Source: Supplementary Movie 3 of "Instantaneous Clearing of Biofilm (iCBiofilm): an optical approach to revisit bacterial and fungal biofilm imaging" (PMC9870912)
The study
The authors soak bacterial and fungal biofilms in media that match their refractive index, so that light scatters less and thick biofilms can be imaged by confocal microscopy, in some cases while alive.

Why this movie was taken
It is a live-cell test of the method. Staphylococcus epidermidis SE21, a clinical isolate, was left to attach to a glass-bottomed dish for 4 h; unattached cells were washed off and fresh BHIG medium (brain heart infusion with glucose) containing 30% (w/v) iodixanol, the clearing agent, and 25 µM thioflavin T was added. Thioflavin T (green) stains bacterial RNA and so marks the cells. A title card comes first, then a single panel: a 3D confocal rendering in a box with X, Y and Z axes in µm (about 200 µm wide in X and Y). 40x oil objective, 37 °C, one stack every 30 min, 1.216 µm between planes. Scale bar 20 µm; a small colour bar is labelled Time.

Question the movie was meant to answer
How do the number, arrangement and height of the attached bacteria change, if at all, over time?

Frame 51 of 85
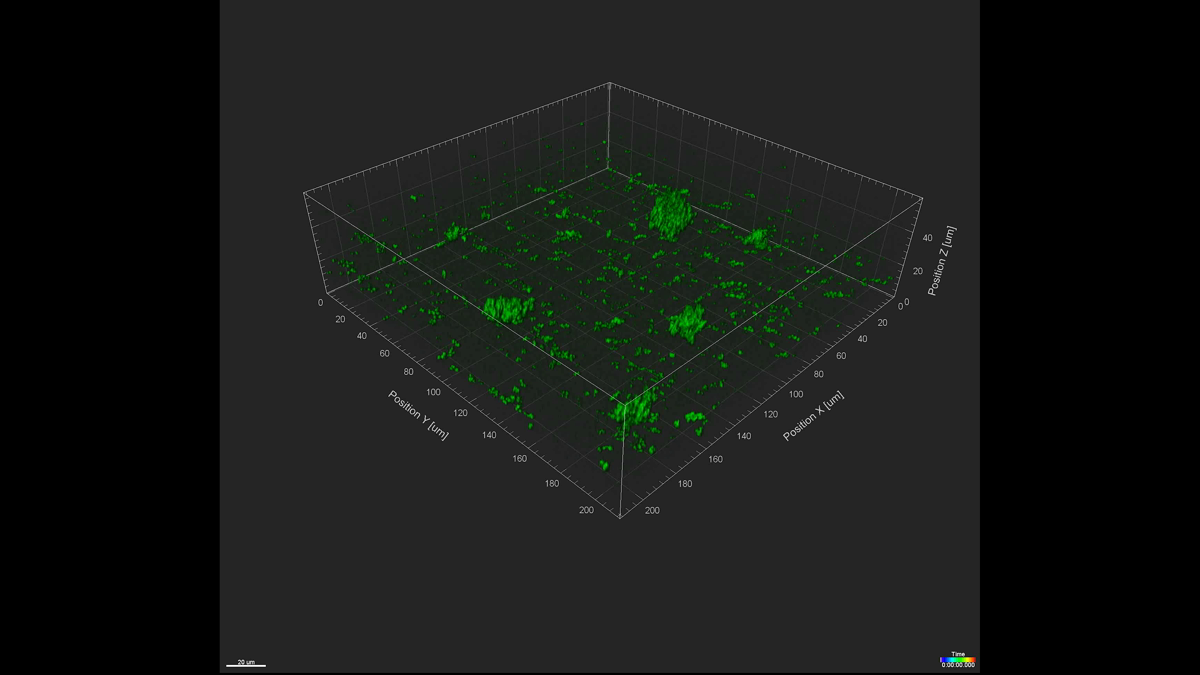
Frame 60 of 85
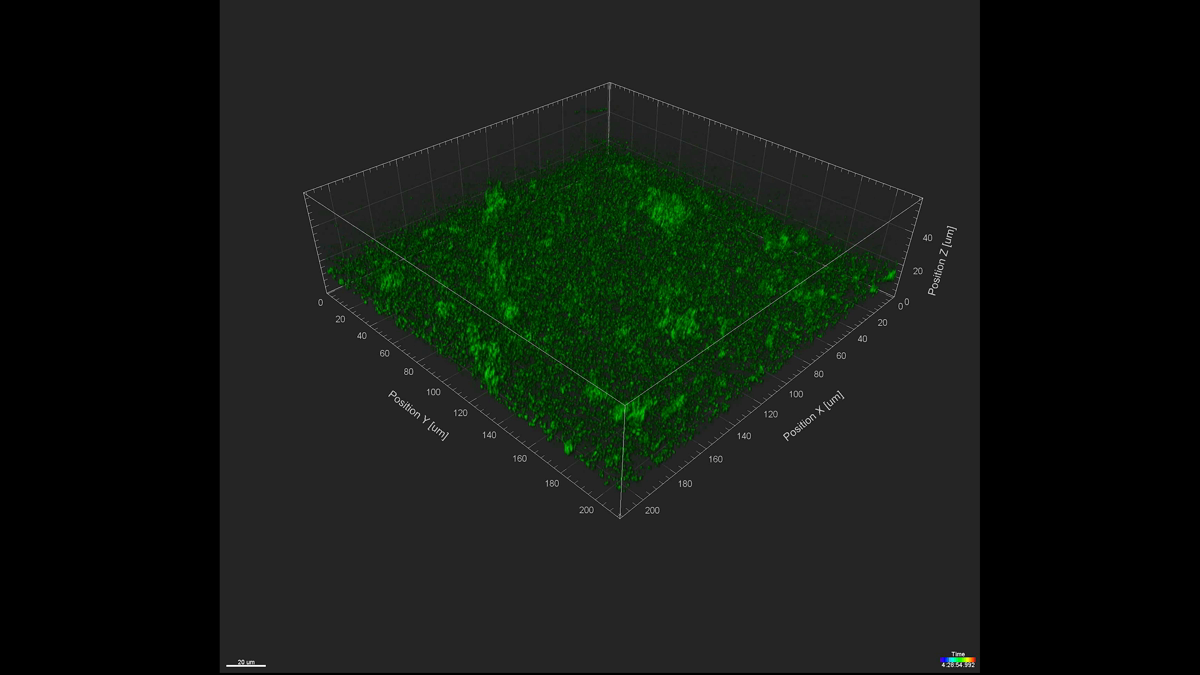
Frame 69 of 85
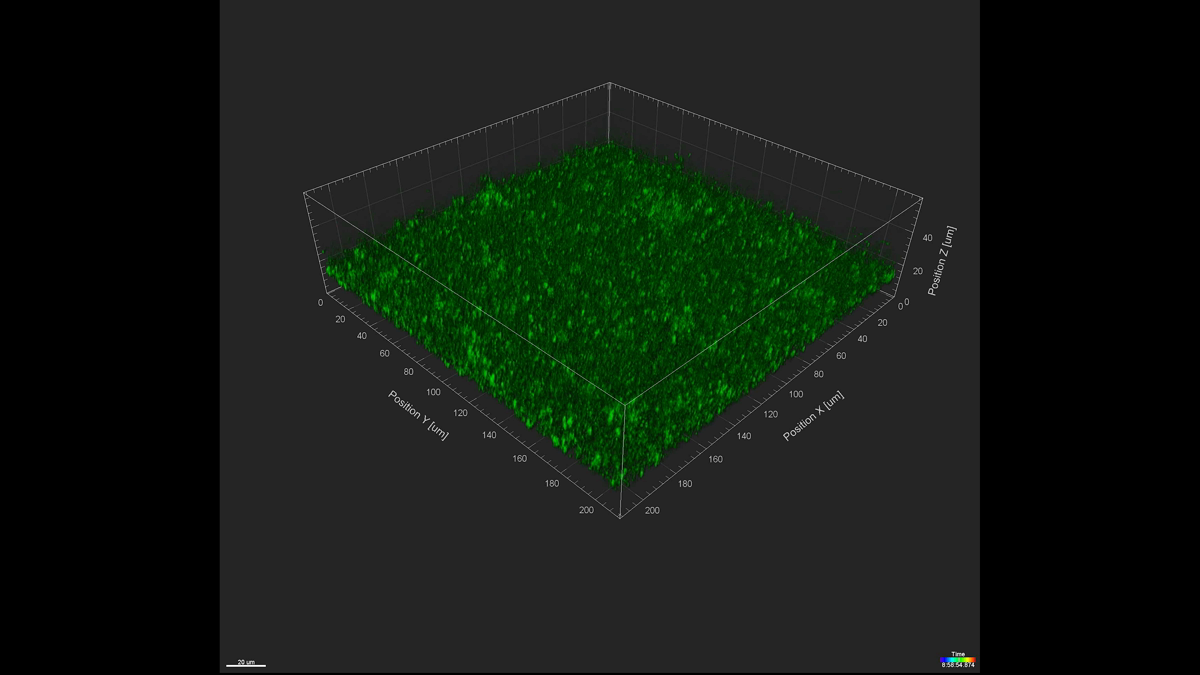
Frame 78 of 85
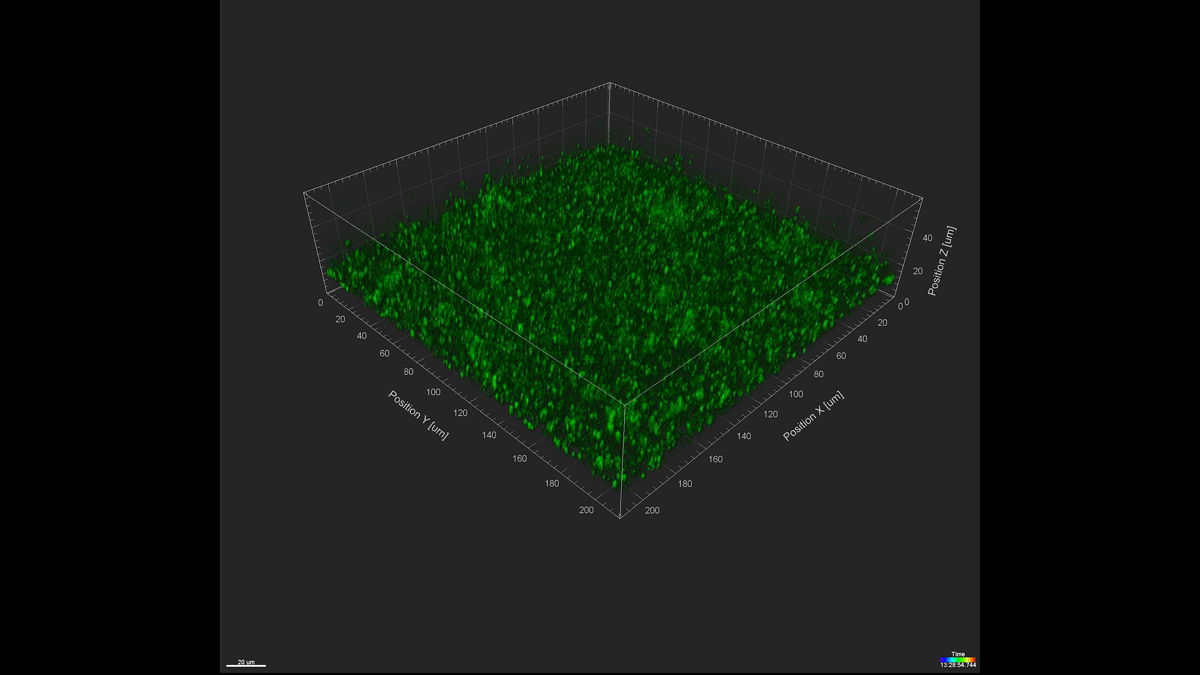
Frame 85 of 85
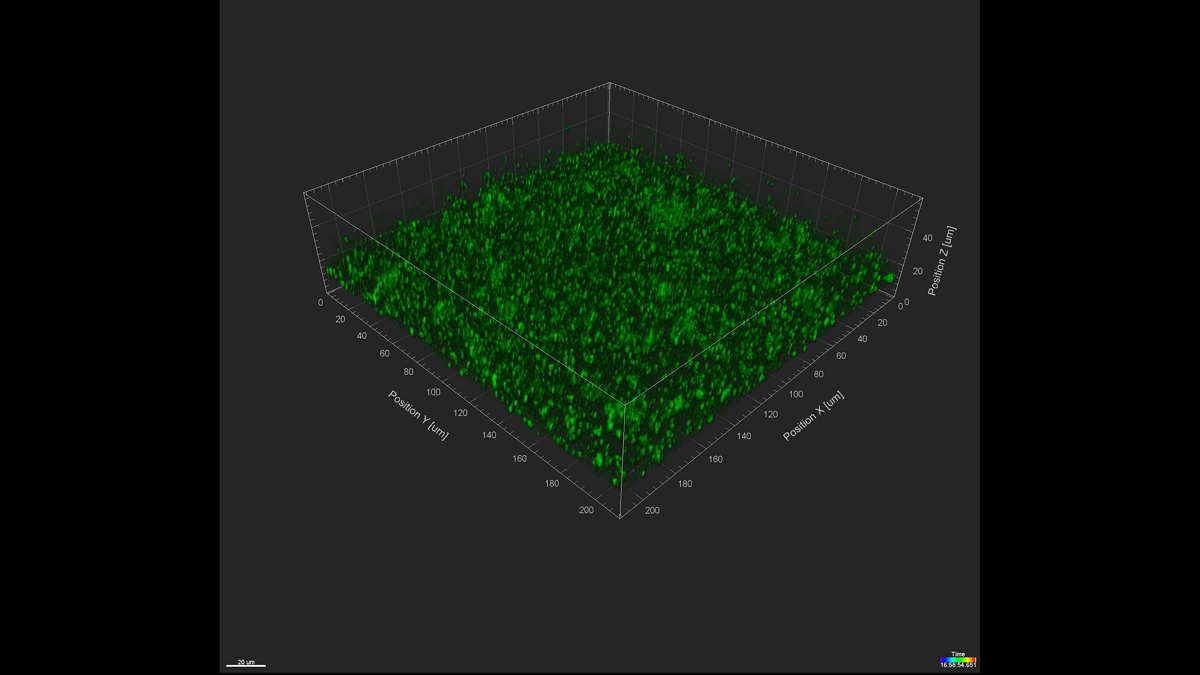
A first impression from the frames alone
Stained cells stand above the carpet across apparently empty space, and most stay in place for hours. Frames: the upper edge roughens late, with isolated thioflavin T-positive cells separated from the dense layer by unstained space. The notes record about seven in ten in place after 30 min and about six in ten after 3 h. Knowledge: S. epidermidis cannot swim, and a free coccus would drift or sink well within one 30 min interval. Inference: something unstained holds them, such as matrix or cells with little RNA or dye. The real biofilm may then be taller than its stain, so the height plateau could partly be a staining limit. This fits the authors' reflected-light companion movie, where height keeps rising late.

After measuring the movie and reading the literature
Some bacteria stay put above the biofilm surface
Late in the movie, scattered bright bacteria sit several micrometres above the visible biofilm; a minority can be followed continuously in one place for three hours while others come and go, so something the dye shows poorly, perhaps the strain's known sticky polysaccharide or dim neighbouring cells, probably holds some of them, but this was not tested.

The material that would hold these cells was never stained or perturbed here, and the movie cannot test it. What can be tested is whether cells above the late Staphylococcus epidermidis carpet stay put. Some do; 'most' is too strong.

Detached bright objects above the carpet's outline are rare at frames 64-72 and number 11-33 at frames 75-85, usually about 7-11 µm above it. Counting every detection gives 67% in place after 30 min and 51% after 3 h, against 5-6% by chance, close to the first reader's figures. But long-lived cells are counted repeatedly. Counted once each, 22 of 44 places are still lit after 3 h, where chance is 0.16-0.36, and only 12 of 44 are lit in every stack between. Strict linking follows 8 of 52 for 3 h; shifted controls yield no track of even 2 h in 292. A persistent minority is therefore real. The method also sees movement: specks in the first two hours recur 5-12% of the time, and the highest late ones 1 in 11. Matched elevated objects shift with the carpet when focus jumps, as part of the specimen should.

No stained column lies beneath them, yet the gap is not wholly dark: 94% carry faint green, absent higher up. This could be blur or dim cells. Dim cells are plausible because the carpet itself turns to bright dots on darkening ground. Polysaccharide is also plausible: this strain is PIA-dependent, and in a PIA-rich S. aureus the authors' lectin stain lies above the cells. The argument that free cells would sink is unsafe, since the authors report that concentrated iodixanol prevents sedimentation, and they warn that floating appearances can falsely suggest hidden matrix.

Reflected light without dye repeats persistent specks (43% after 30 min, 9% by chance). The MitoTracker movie does not clearly do so: high objects recur at chance, and the few late near-surface repeats may be one or two structures. The reflected surface keeps rising late while thioflavin occupancy at 20 µm does not, but it is another dish and rendering, so a staining-limited plateau is unproved.

Fig. 2f shows the rough fringe without measuring it. Spaced, less mobile cells in S. epidermidis biofilm are known (PMC4536489). What remains is a modest new example, in one dye movie and one dye-free companion of one strain.

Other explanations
1) Free cells replacing each other at the same places by chance: about 5% as the whole story; 10/52 tracks last 2 h or more against 0/292 in shifted controls. Mobile or transient cells do explain much of the rest, since 33/52 are not relinked, and the specks above 30 px. 2) Ordinary carpet peaks with the gap created by display threshold, blur or perspective: about 20%. For: faint green in 94% of gaps and the carpet outline falling about 5-6 px late at one site. Against: gap signal equals the flanks, so no peak shape is seen. 3) Noise or fixed detector pattern: about 2%; objects shift with focus and accumulate. 4) Medium viscosity or buoyancy alone: about 3%. The authors say concentrated iodixanol prevented sedimentation of cells, so the reader's 'would sink' is unsafe, but early specks in the same medium do not persist. 5) The clearing medium loosening the biofilm: possible as a cause of the fringe. Iohexol made S. aureus MR23 biofilm float (Supplementary Fig. 5); iodixanol did not remove pre-formed SE21 biofilm (Fig. 2d).

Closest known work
Nearest opened: PMC4536489. Same: S. epidermidis (RP62A) biofilms range from dense to low-density cell structures in a mainly PIA matrix, and cell mobility is reduced against planktonic cells. Differs: short-time tracking; the passages read contain no hours-long tracking above a stained carpet. PMC9870912 (source, opened): PIA layer above cells and fibres joining cells, but in fixed S. aureus MR10 with lectin stain. Left as new: only the measured 3 h persistence of a minority of elevated SE21 cells. PMC4322838, PMC5064449 and PMC6611762 were seen as search openings, not opened; the search for stain-limited thickness gave no direct match.

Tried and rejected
'Most stay in place': rejected per object, 12/44 continuous and 8/52 strictly tracked for 3 h. 'Apparently empty' gap: weakened, faint green in 94%. Stained stalk: not found. Fixed detector noise: rejected. Receding carpet exposing old peaks as sole cause: weakened, 8-16 px positions were mostly dark at frames 66-70 (0-0.19 lit). Highest specks held: rejected, 1/11; a looser lit-position test on only three such objects gave 0, 2, 0 and 1 of 3. Movie 5 first count: discarded, axis-line contamination. Absolute ThT against reflected height: not comparable. Movie 4 specks at 8-20 px: chance too high (0.30).

